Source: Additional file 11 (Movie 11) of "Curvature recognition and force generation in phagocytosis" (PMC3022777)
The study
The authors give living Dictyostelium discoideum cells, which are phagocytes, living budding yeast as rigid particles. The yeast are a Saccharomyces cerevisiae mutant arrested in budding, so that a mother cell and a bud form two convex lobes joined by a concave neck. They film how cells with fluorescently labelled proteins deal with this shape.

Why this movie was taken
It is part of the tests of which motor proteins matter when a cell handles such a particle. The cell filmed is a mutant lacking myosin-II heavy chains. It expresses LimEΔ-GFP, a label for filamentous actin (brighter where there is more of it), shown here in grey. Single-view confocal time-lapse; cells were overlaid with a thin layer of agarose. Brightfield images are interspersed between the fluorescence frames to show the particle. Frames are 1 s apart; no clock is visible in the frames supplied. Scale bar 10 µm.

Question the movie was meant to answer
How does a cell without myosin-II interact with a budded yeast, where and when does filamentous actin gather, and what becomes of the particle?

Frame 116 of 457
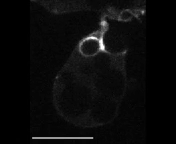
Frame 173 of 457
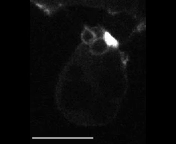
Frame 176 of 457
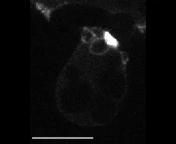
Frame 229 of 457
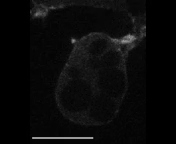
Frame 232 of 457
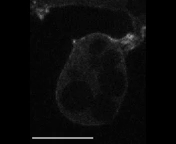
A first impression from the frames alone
A budded yeast ends up as two separated lobes in a cell lacking myosin-II. Seen: the F-actin ring that closes around the smaller lobe can be followed into a lasting internal compartment. The larger lobe is outside in the later brightfield views, with cortex and a growing width of cytoplasm between the two. Established: a rigid yeast still joined at its neck should not let its lobes drift apart, and myosin-II is the usual candidate for pinching. Inference: the yeast was severed, or its neck broken, by actin assembly or other motors. The cut itself is not seen, and this is one section of one cell.

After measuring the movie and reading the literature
Amoeba without myosin-II cuts a budded yeast
One amoeba lacking the main contractile motor, myosin-II, gathers actin at the neck of a budded yeast and ends up with the bud inside and the mother cell outside, which is what the source paper itself reports for this cell.

One Dictyostelium cell without myosin-II heavy chains meets one yeast made of a mother and a bud. The first reader noticed that the bud ends up inside and the mother outside, and asked whether the yeast had been cut without the usual contractile motor. Two things cannot be tested here: a bridge in another focal plane, and whether this yeast parts by itself.

Within that limit the observation holds, in 1 of 1 particle. At the start the lobes touch, with centres about 4.2 µm apart. Actin lines both lobes, closes round the bud by about frame 98, and builds a near-saturated plug between bud and mother at frames 137-193 before fading by about 233. The bud can be followed first as an actin ring, then as a dark disc to frame 425, well above cytoplasm controls and apart from its neighbour. From frame 222 the cortex runs over the bud, and at frames 280-300 a new cup forms against the mother alone. By frame 426 the centres are 5.7 to 6.5 µm apart, depending on the method. Against this, the distance up to frame 304 is barely above the joined value, so the early separation rests on the cortex and the new cup.

The best reading is that the neck was severed or broken while clamped by actin. Cells with myosin-II do the same in 2 of the 4 other movies opened; the other two end in release or retraction. What broke the neck is untested. Actin assembly or myosin-I is inference, the latter being the authors' own proposal in Figure 12, and the yeast is a cell-wall mutant whose neck may be weak. One cell shows that myosin-II was not required there; it does not show that myosin-II never contributes.

None of this is new. The paper states that a myosin-II-null cell was seen severing a budded yeast and argues that myosin-II is unlikely to provide the force. Figure 11b shows this very cell with the swallowed bud and external mother marked at 377 s, and Figure 10 shows no myosin-II at the neck. Later macrophage work likewise gives target constriction mainly to Arp2/3-driven actin with class I myosins.

The only leftover is a possibly slower loss of the actin plug than in Movie 1, one cell against another. The finding is real, and already published in its source.

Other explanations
1. Lobes still joined through another plane, about 0.07. For: single section; distances near the joined value up to frame 304. Against: 31-40 px late versus about 25 px when joined (tilting a rigid pair only shortens its projection, though the early pair may have been tilted), and unbroken cortex over the bud.
2. The lasting compartment is a vacuole and the bud was lost, about 0.03. For: faint in brightfield. Against: continuous separate dark disc to frame 425, faint round body in brightfield, the authors' mark on it at 377 s.
3. The neck was already weak and the yeast parted by itself; this concerns cause, not outcome, and I give it 0.1-0.15 as main cause. For: mnn1 mnn2 cell-wall mutant, no control found. Against: 2 of 4 comparison movies end with release or retraction after long attempts, without parting.
4. Splice or repeated frames: not supported.

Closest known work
PMC3022777 (opened): same cell, same outcome, same inference about myosin-II; nothing of substance is left as new.
PMC8585483 (opened, passages): macrophages constrict soft beads by Arp2/3-driven 'teeth' with myosin 1e/1f; myosin-II acts in late cup closure and forms rings at partial-eating attempts. Same theme; differs in cell type and in targets that cannot be severed.
Not opened, search summaries only: PMC13142426 (Myo1e/f in cup closure), PMC6495370 (Entamoeba trogocytosis).

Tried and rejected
Timing the cut from fluorescence distances at frames 149-169: rejected, the faint ring fit jumps 5-6 px and conflicts with brightfield at 174. The plug's solid shape as a sign of a cut neck: rejected, S1 shows a similarly solid plug before its lobe moves off. First bud tracker after frame 233: rejected (radius at limit) and replaced by a check. Frame duplication: none. Confusion with the neighbouring compartment: rejected.

